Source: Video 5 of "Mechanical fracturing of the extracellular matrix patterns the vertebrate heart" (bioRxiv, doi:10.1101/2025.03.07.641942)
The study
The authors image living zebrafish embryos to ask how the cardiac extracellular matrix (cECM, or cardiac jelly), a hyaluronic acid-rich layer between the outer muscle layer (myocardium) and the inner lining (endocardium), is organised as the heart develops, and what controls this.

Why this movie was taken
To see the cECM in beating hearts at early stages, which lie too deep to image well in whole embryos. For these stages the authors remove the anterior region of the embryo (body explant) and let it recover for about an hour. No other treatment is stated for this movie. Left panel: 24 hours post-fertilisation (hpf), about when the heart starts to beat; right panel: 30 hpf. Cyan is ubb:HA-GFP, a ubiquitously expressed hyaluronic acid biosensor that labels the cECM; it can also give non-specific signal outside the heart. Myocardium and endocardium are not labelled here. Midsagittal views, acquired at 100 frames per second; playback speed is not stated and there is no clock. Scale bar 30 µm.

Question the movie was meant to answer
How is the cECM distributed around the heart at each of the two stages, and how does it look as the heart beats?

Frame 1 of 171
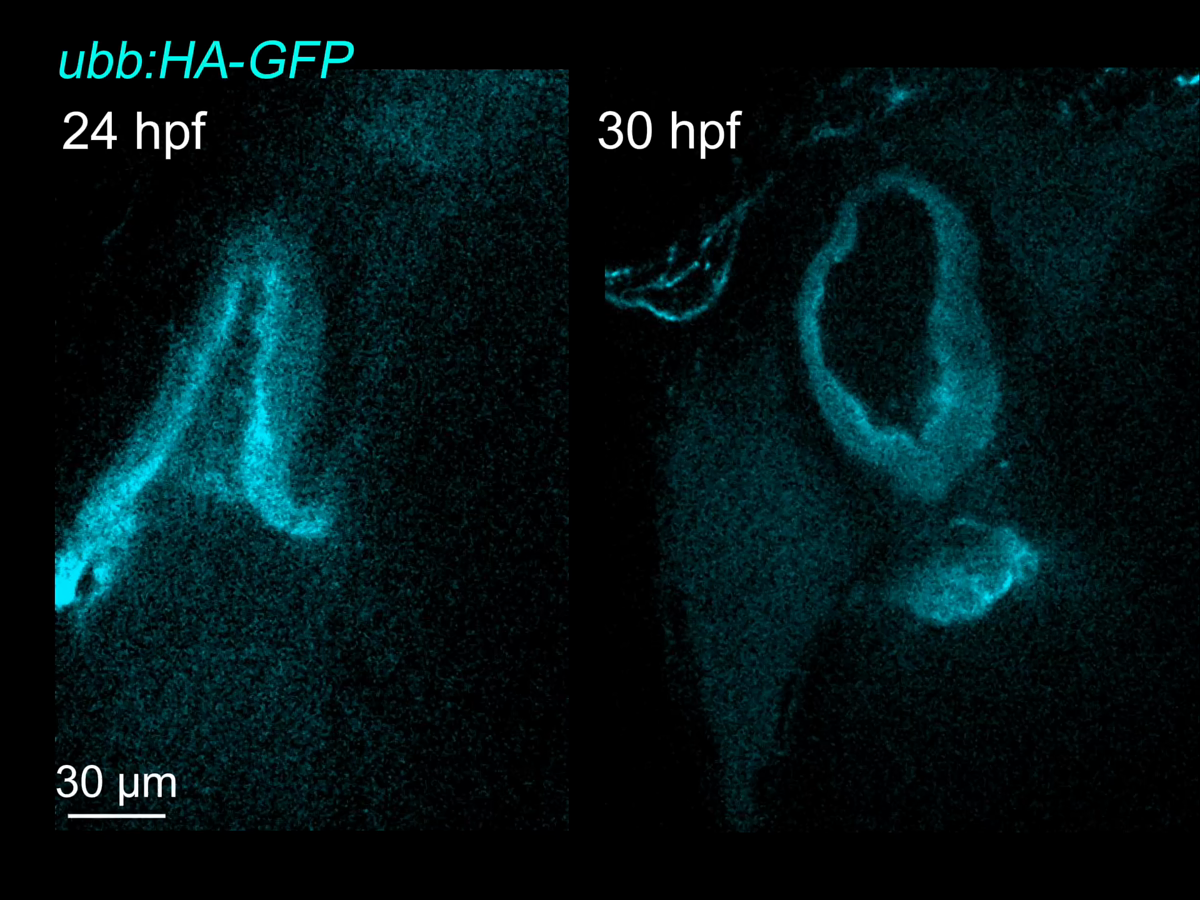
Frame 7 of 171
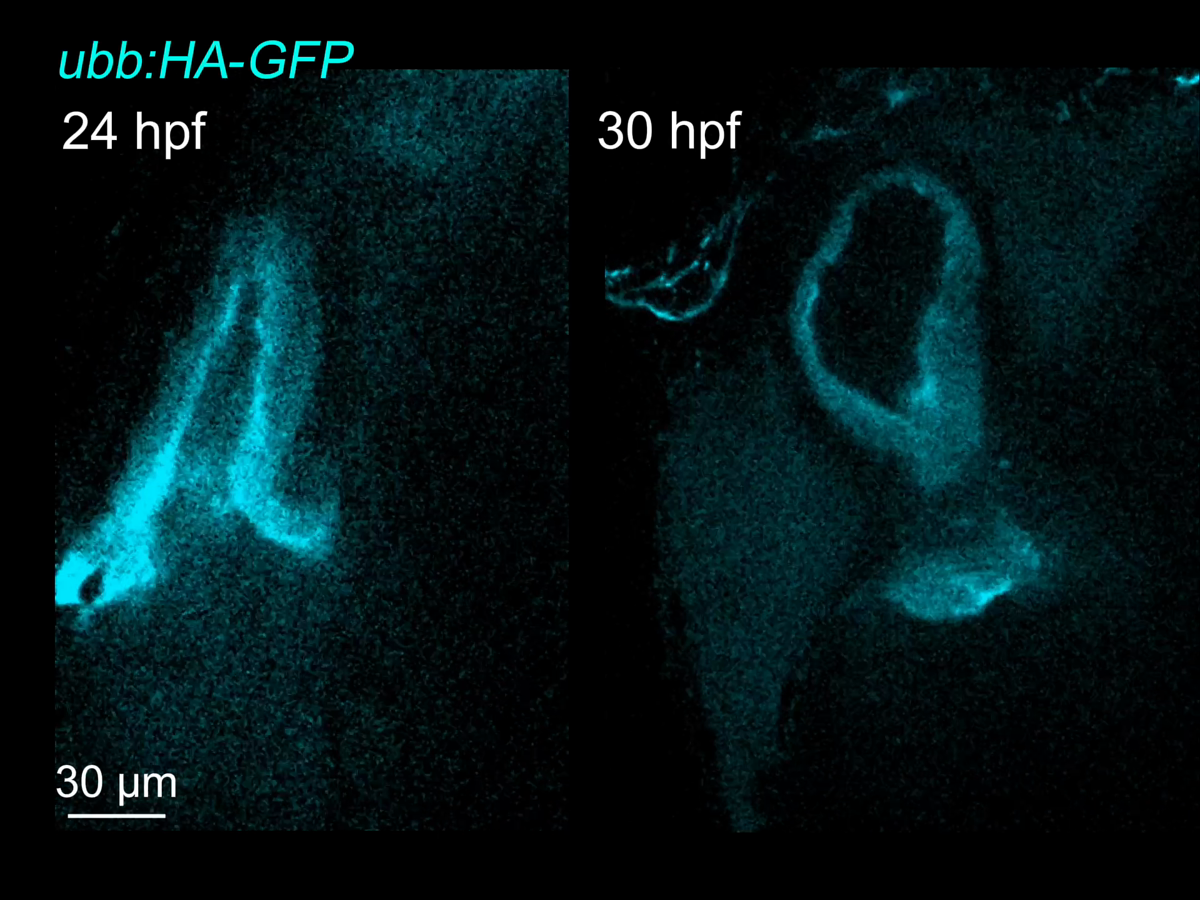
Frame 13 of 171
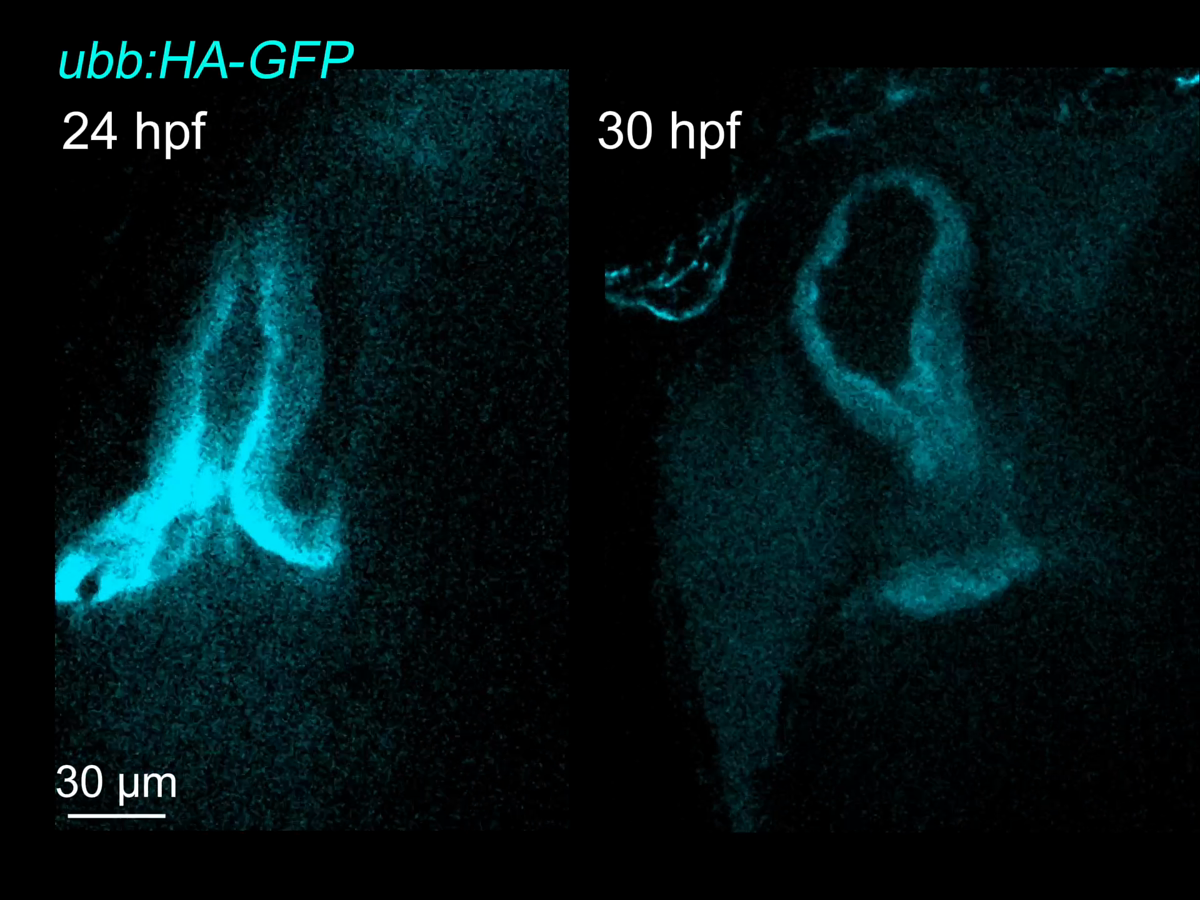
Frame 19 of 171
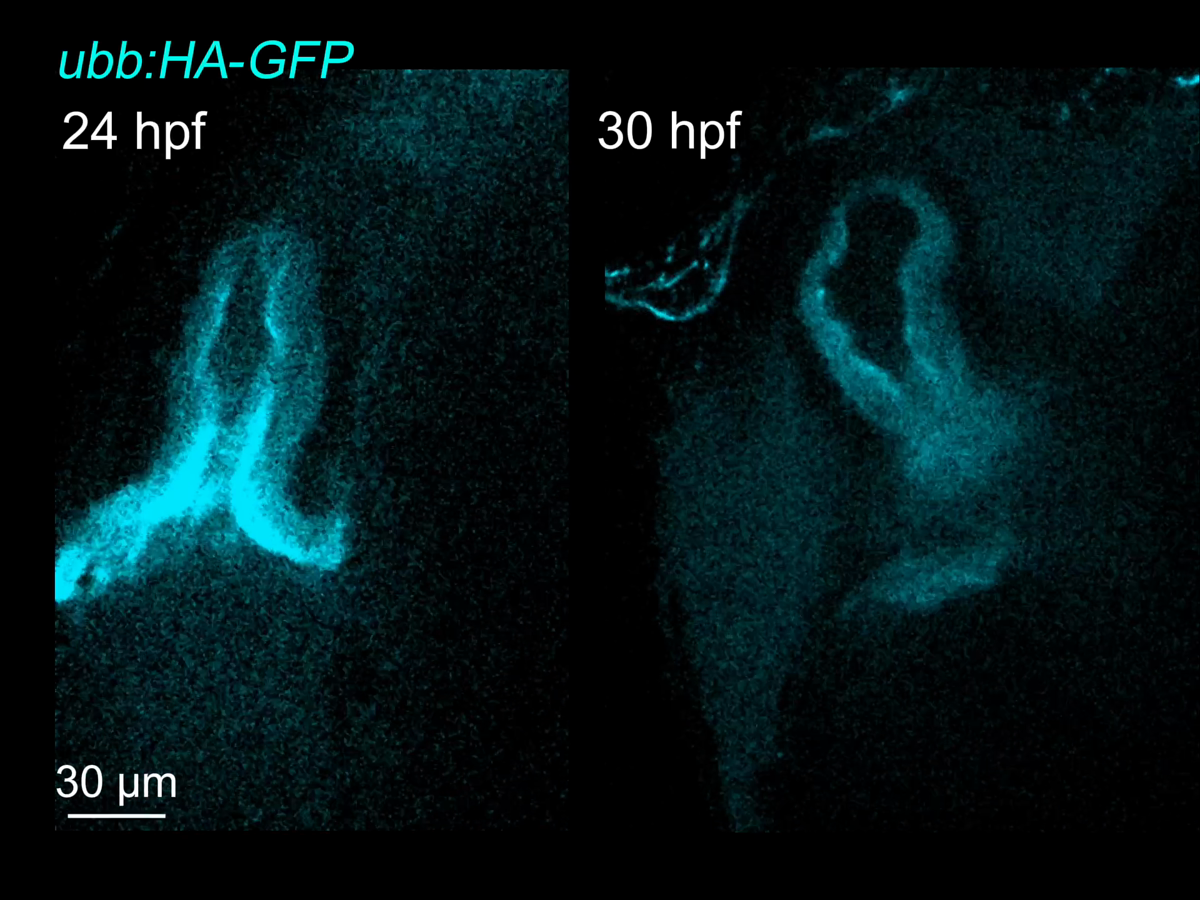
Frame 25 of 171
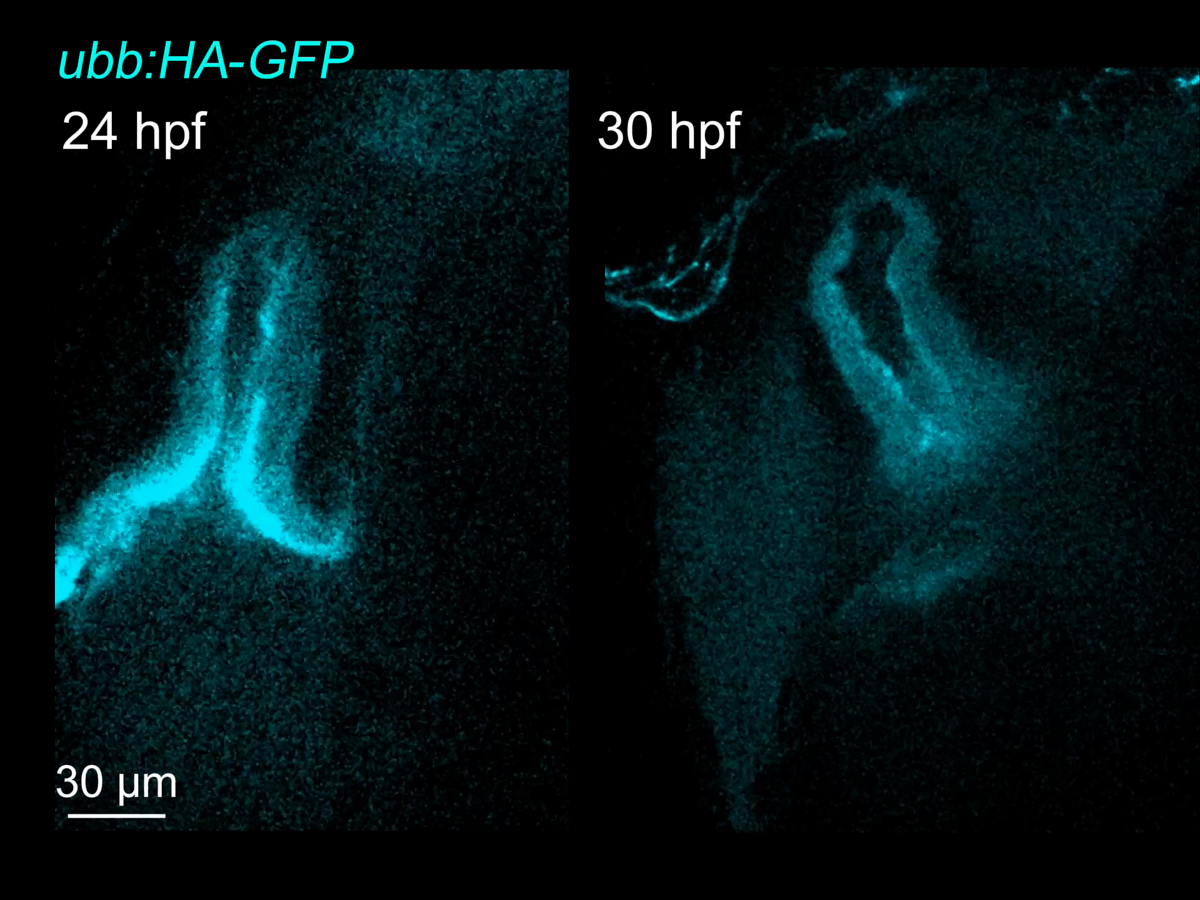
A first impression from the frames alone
The jelly goes from two fairly even linings at 24 hpf to a side-biased, stepped sleeve at 30 hpf, and the bias survives the beat. Seen: at 24 hpf both limbs keep a similar jelly thickness along the tube. At 30 hpf one wall is about 8 µm thick and the opposite wall is 10 to more than 20 µm. The side difference is visible both when the chamber is full (1-5) and when it is squeezed (25-39). Inference: contraction alone does not create the asymmetry, so it is probably built into the matrix by regional synthesis, degradation or accumulated stretch. Six hours is fast for such remodelling. Caveat: this is one plane of one heart per stage, and the cut may be oblique.

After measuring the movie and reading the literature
Heart jelly is lopsided, but not newly so
In the one 30-hour zebrafish heart filmed, the dimly labelled jelly reaches further out on one side through the one recorded beat, but the one 24-hour heart shows a similar bias by most measures, slanted-view blur may explain much of it, and published work already describes such lopsidedness at 26 hours.

The cardiac jelly separates the muscle tube from its inner lining. The first reader saw even linings at 24 hpf and a one-sided sleeve at 30 hpf, and inferred rapid remodelling. The tests that would settle this (labelled muscle in volume, one heart followed over time, a stopped heart) cannot be run on this movie. It holds one beat of one heart per stage, looped: 22 images at 24 hpf and 19 at 30 hpf.

At 30 hpf the asymmetry is visible. Near full, one wall is about 7 µm and the other about 16 µm; the thick side ramps to about 20 µm at the lower end. The ratio exceeds 1 in 19/19 images with the edge at 35% of peak and in 18/19 at half-maximum. It is larger when full than squeezed, so contraction alone does not make it. The thin wall thickens as the lumen shrinks (rho -0.90), as reviewed for early heart tubes.

The asymmetry lies in dim outer signal. With fixed cutoffs the median falls from 1.81 to 0.96, and at the highest only 6/19 images favour the thick side. Its outer border is blurrier in 19/19 images, 10.5 against 4.3 µm. A slanted cut could give this; a dimmer wall would also shrink under a high cutoff, so the test does not decide.

The claimed change with age is not supported. At 24 hpf the right limb is 1.54-1.59 times the left at cutoffs 40-60, in 22/22 images, and 1.35 at the 35% edge. Half-maximum disagrees: 0.91, right thicker in only 8/22. That side is also blurrier in 22/22 images, so section angle may matter at both ages.

That asymmetry is built into the matrix remains plausible but untested here. Derrick et al. reported thicker left-sided jelly at 26 hpf, ratio 1.667, strongest at the venous pole, Hapln1a dependent, and kept through the cycle in the live atrium. At 34 hpf it extends into the proximal ventricle. The source paper shows even-to-uneven thickness along one wall in 26/28 and 15/17 embryos, attributes fractures to beating and finds local HA synthesis or degradation not required. Figures S5, S7 and S8 show no two-wall ratio through a beat at these stages.

Conclusion: one heart per stage, each with a threshold-dependent side bias. Best read as known tube patterning plus filling-related thinning, exaggerated by section plane (about 65%, inference); a mainly optical effect is the chief rival (about 25%). Little is left as new.

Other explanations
1. Mainly an optical/oblique-section effect. For: outer fall 10.5 against 4.3 µm, and ratio 0.96 at cutoff 70; same pattern at 24 hpf. Against: the thick side is dimmer, so a high cutoff also underestimates it; bias in 19/19 at cutoffs 30-50; muscle-labelled published sections show real thick/thin differences. About 25%.
2. Bias newly arises between 24 and 30 hpf (reader). For: half-maximum ratio 0.91 then 1.57. Against: 24 hpf ratio 1.54-1.59 in 22/22 images; different hearts and planes; 26 hpf asymmetry published. About 10%.
3. Contraction alone makes the bias. Against: ratio is larger when full than squeezed. Under 5%.
4. Local matrix control (cause of explanation 1's patterning, so not exclusive). Hapln1a supports it for the side bias; the source finds local HA synthesis/degradation not required for fractures. The movie cannot separate these.

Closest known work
Nearest: PMC8752364 (opened). 26 hpf zebrafish tube, left-sided ECM expansion, mean L/R 1.667 (n = 7), stronger at the venous pole, atrial asymmetry 'maintained throughout the cardiac cycle' in live hearts, Hapln1a dependent. Same: side bias kept through the beat, before 30 hpf. Differs: known orientation; atrium live, ventricle in fixed tissue. Left as new: only a 30 hpf live example in one plane.
PMC11778784 (opened): at 34 hpf left atrial ECM thickest, extending into the proximal ventricle.
PMC6463132 (opened): jelly non-uniform around the early tube and thinner in diastole; mainly chick.
PMC11266798 (opened): contraction remodels cECM at 48-98 hpf.

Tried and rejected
Early segmentation and ray-normal versions failed in several frames; replaced in a check. Row-based 24 hpf widths (R/L 1.03-1.59) replaced by perpendicular profiles. Cycles as replicates rejected (loops). Four-frame edge control extended to all images, which weakened the 30 hpf bias at high cutoff and strengthened the 24 hpf bias. Rate: 19 images at 100 fps would be about 316 beats/min against about 150 in Fig. 3C; unexplained, so no speeds used. A stray '20 µm' label at frames 62-63 does not match the 30 µm bar; absolute sizes carry that caveat.

